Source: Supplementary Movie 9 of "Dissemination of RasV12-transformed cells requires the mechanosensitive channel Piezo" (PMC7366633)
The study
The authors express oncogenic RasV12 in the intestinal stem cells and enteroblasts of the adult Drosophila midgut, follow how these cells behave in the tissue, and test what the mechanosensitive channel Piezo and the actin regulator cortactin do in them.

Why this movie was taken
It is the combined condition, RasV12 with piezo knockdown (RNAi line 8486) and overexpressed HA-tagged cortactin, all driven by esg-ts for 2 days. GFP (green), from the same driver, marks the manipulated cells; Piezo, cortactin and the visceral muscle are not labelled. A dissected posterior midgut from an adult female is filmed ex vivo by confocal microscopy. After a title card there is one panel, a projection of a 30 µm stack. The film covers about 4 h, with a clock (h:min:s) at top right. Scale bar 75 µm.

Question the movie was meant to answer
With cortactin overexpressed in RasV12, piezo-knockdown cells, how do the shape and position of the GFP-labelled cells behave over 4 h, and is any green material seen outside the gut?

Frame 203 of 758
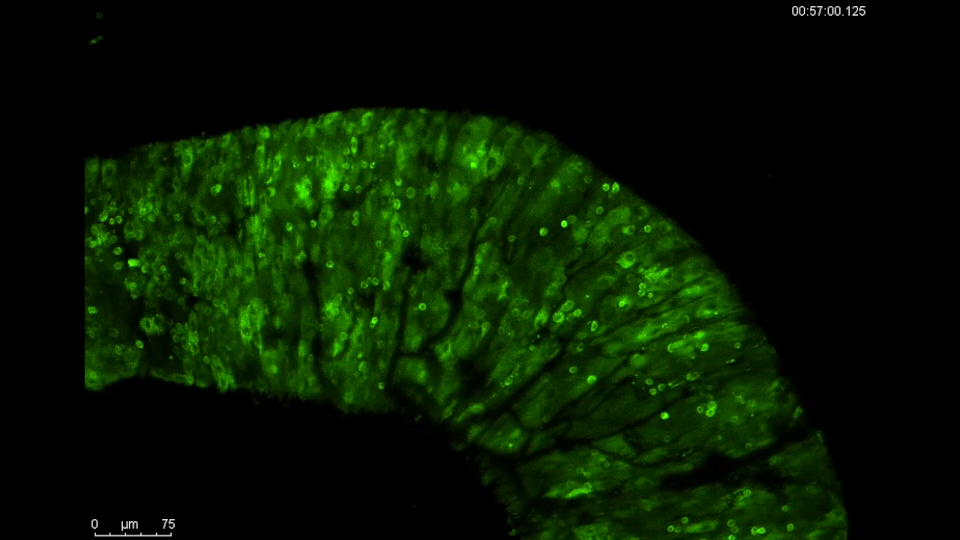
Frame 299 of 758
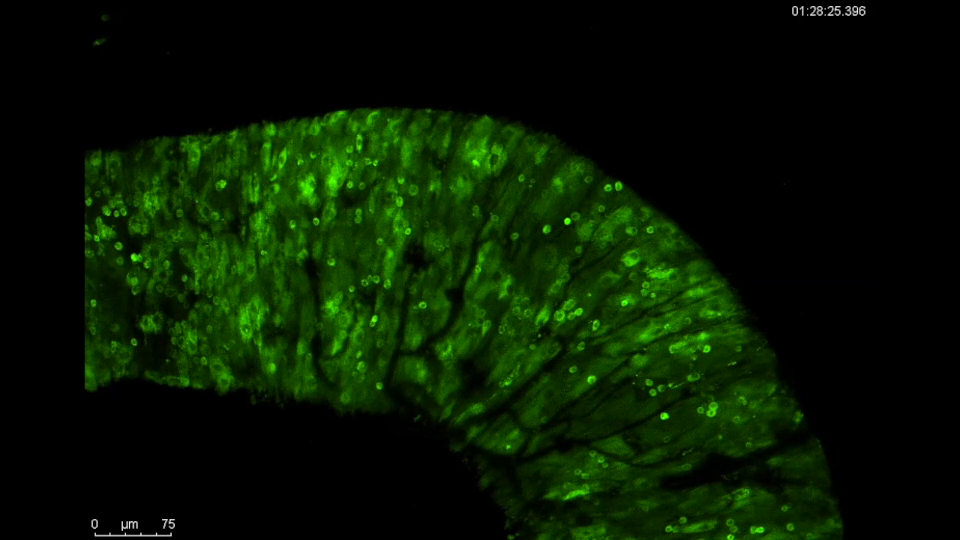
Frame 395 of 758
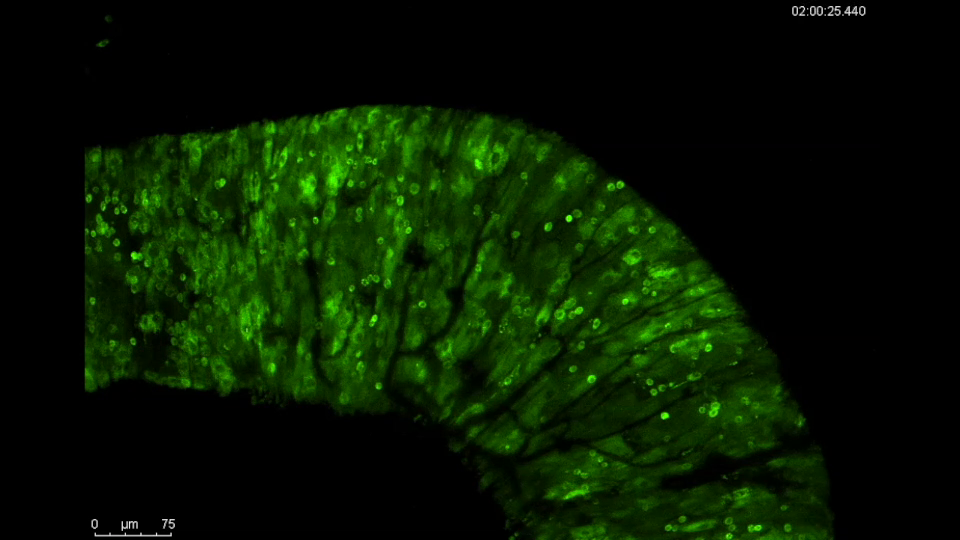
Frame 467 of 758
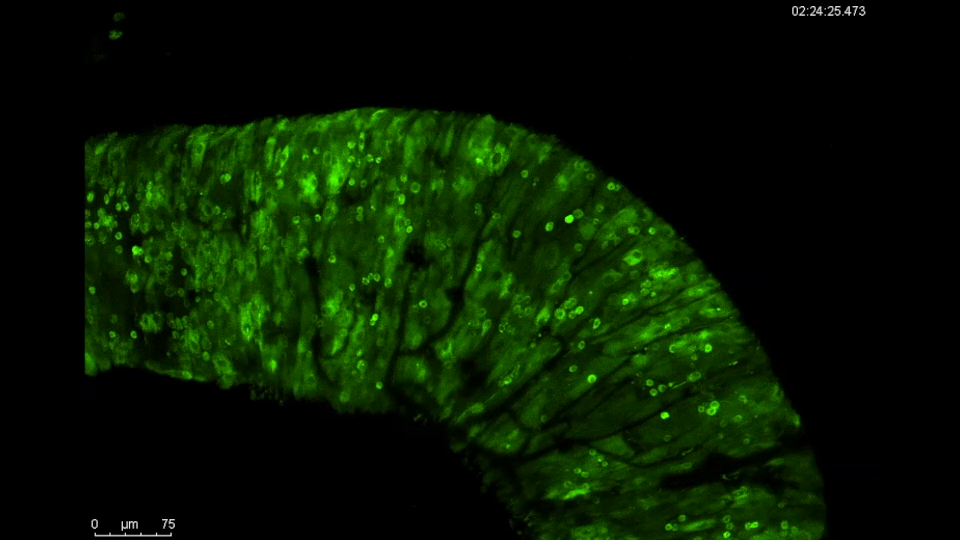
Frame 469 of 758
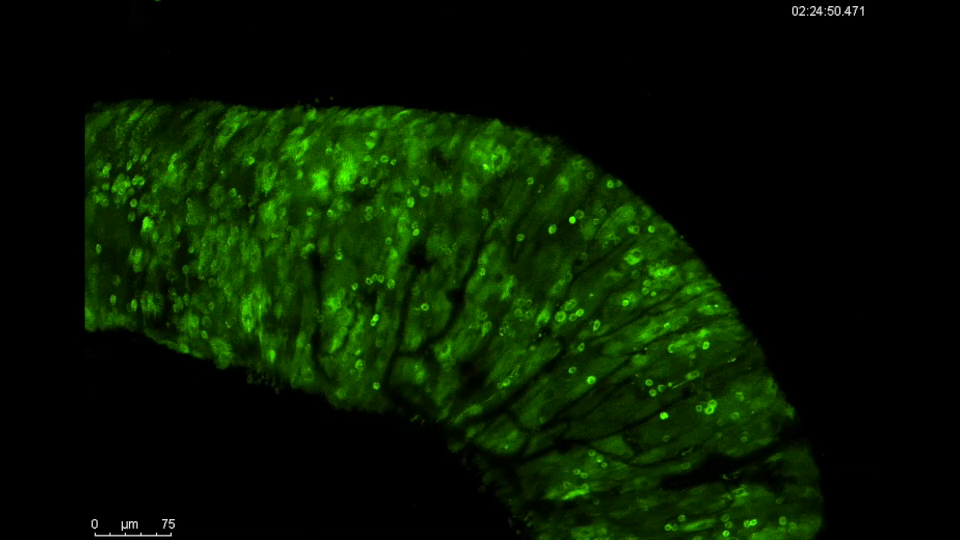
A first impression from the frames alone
Row of small round GFP-positive bodies builds up outside the inner edge and then stays for two hours. Seen: one or two beads near 0:50 become about six or seven bodies, each about 4-7 µm, by 2:00. They survive the roll at 2:24 without scattering and are still there at 4:00. Established: free blebs usually retract within minutes, and stem cells or enteroblasts are larger than most of these bodies. Inference: they may be large vesicles or cell fragments tethered to basement membrane or muscle after basal extrusion, which would be a partial return of the Ras phenotype with cortactin despite piezo knockdown. Rolling of the edge could also simply expose them.

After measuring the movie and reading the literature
Row of green beads on gut's inner edge
In one fly gut carrying cancer-like cells with reduced Piezo channel and extra cortactin, about six small green bodies become visible along one short stretch of the inner edge within two hours and most stay put until the end, but only two of the six clearly appeared while the nearby tissue was still, so some or all may have been brought into view by the gut turning.

The tests that would decide this, z-slices, a muscle or laminin label, and more guts, cannot be run on the movie, and the one automatic comparison between genotypes gave the wrong order and is uninformative. What follows concerns one cluster in one gut.

The midgut progenitors carry activated Ras, reduced Piezo and extra cortactin. The authors say cortactin restores Mmp1 and muscle damage here but not cell escape or blebbing, so green bodies at the gut's edge could matter.

The bodies are there, in a 30 µm stretch of the inner edge. Two faint beads can be followed by eye from 0:20-0:50, earlier than the first reader said. Around 0:50-1:00 the gut shifts and bright tissue draws back about 15 µm, leaving the beads in a dim gap; two more become distinct with that shift. Over the next hour two further bodies rise slowly at fixed places while the tissue directly above and to the right moves about 1 px and adjoining edges move 0.5-2 px; the outline over the cluster advances 8 px. So 2 of about 6 arise in still surroundings, and 4 of 6 do not. Most are 3-5 µm wide. Five keep their order through the step at 2:24 to the end.

The file refreshes faint detail only every 10 minutes, so the sudden appearance of a bead at 0:50 is a compression step. Refresh frames alone still show the slow rise, and focus is constant. Against a simple build-up, one bead dimmed before brightening, another faded, and the zone had been as bright before the tissue drew back.

Their size matches the paper's large vesicles (ELEVs, 3.1 ± 1.5 µm). By eye, the RasV12 gut shows comparable bodies and the inspected edges of two Piezo-knockdown guts do not. Vesicles or stalled blebs are the likeliest identity, about 50%. That gut turning produced most of the increase is about 40% and compatible with it: the left part of the edge and more distant tissue went on moving 3-6 px. Position outside the muscle, tethering, extrusion and cortactin's role are untested.

Figure 6h already gives about eight vesicles per gut in this genotype, roughly twice that without cortactin and far below RasV12; the text calls this a slight increase. A few bodies on one gut fit that. What is left is their clustering and two-hour persistence, a minor detail until replicated with depth and boundary labels.

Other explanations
(1) Exposure by rolling or sagging of pre-existing surface bodies or bodies outside the 30 µm stack, as the main cause of the increase: about 40%; it can be true together with vesicle identity. For: 2 of 6 early, 2 of 6 with the step at 0:50-1:03; continued deformation elsewhere from 1:00 to 2:00 (left patch 3.8 px, far patch 3.2 px, edge x 150-190 6 px). Against: adjacent edges move <=2 px while the cluster envelope moves 8, and x262 and x270 brighten separately. Depth motion cannot be measured in a projection.
(2) Cell debris, or epithelial cells or folds seen side-on inside the muscle: about 10-15%. For: no boundary label, faint signal. Against: mostly smaller than the ring-shaped cells in the gut.
(3) Compression or focus artefact as cause of the rise: rejected, though compression does produce the apparent sudden onsets.

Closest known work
Nearest, opened: PMC7366633 itself - same movie, same size class, slight rise with cortactin already plotted (Fig 6h). Left as new: only that bodies sit together at one site and persist for about two hours, in one gut.
PMC6199335 (opened, passages): cortactin regulates vesicle release, preferentially at invadopodia; nanometre vesicles in cultured cancer cells.
Abstract only, not opened: PMC4484459 (large oncosomes, 1-10 µm, from blebs), PMC10753850 (blebs as source of vesicles), PMC11473597 (migrasomes on retraction fibres; would need migrating cells, not seen here).

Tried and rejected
Automatic counts of edge and free particles: pick up edge roughness and compression noise, rank this gut lowest at the edge, and in Movie 2 failed to outline the gut; not used for support. Fixed-box peak count: contaminated by tissue texture. Trace of bead x254 as a new arrival: withdrawn, since it is the early left bead shifting within its box. A check used a crop below the gut and shows nothing. Global refocus rejected. The 1:12 clock break: no large whole-frame change. Literature searches for retained vesicles on the fly gut found no closer precedent.

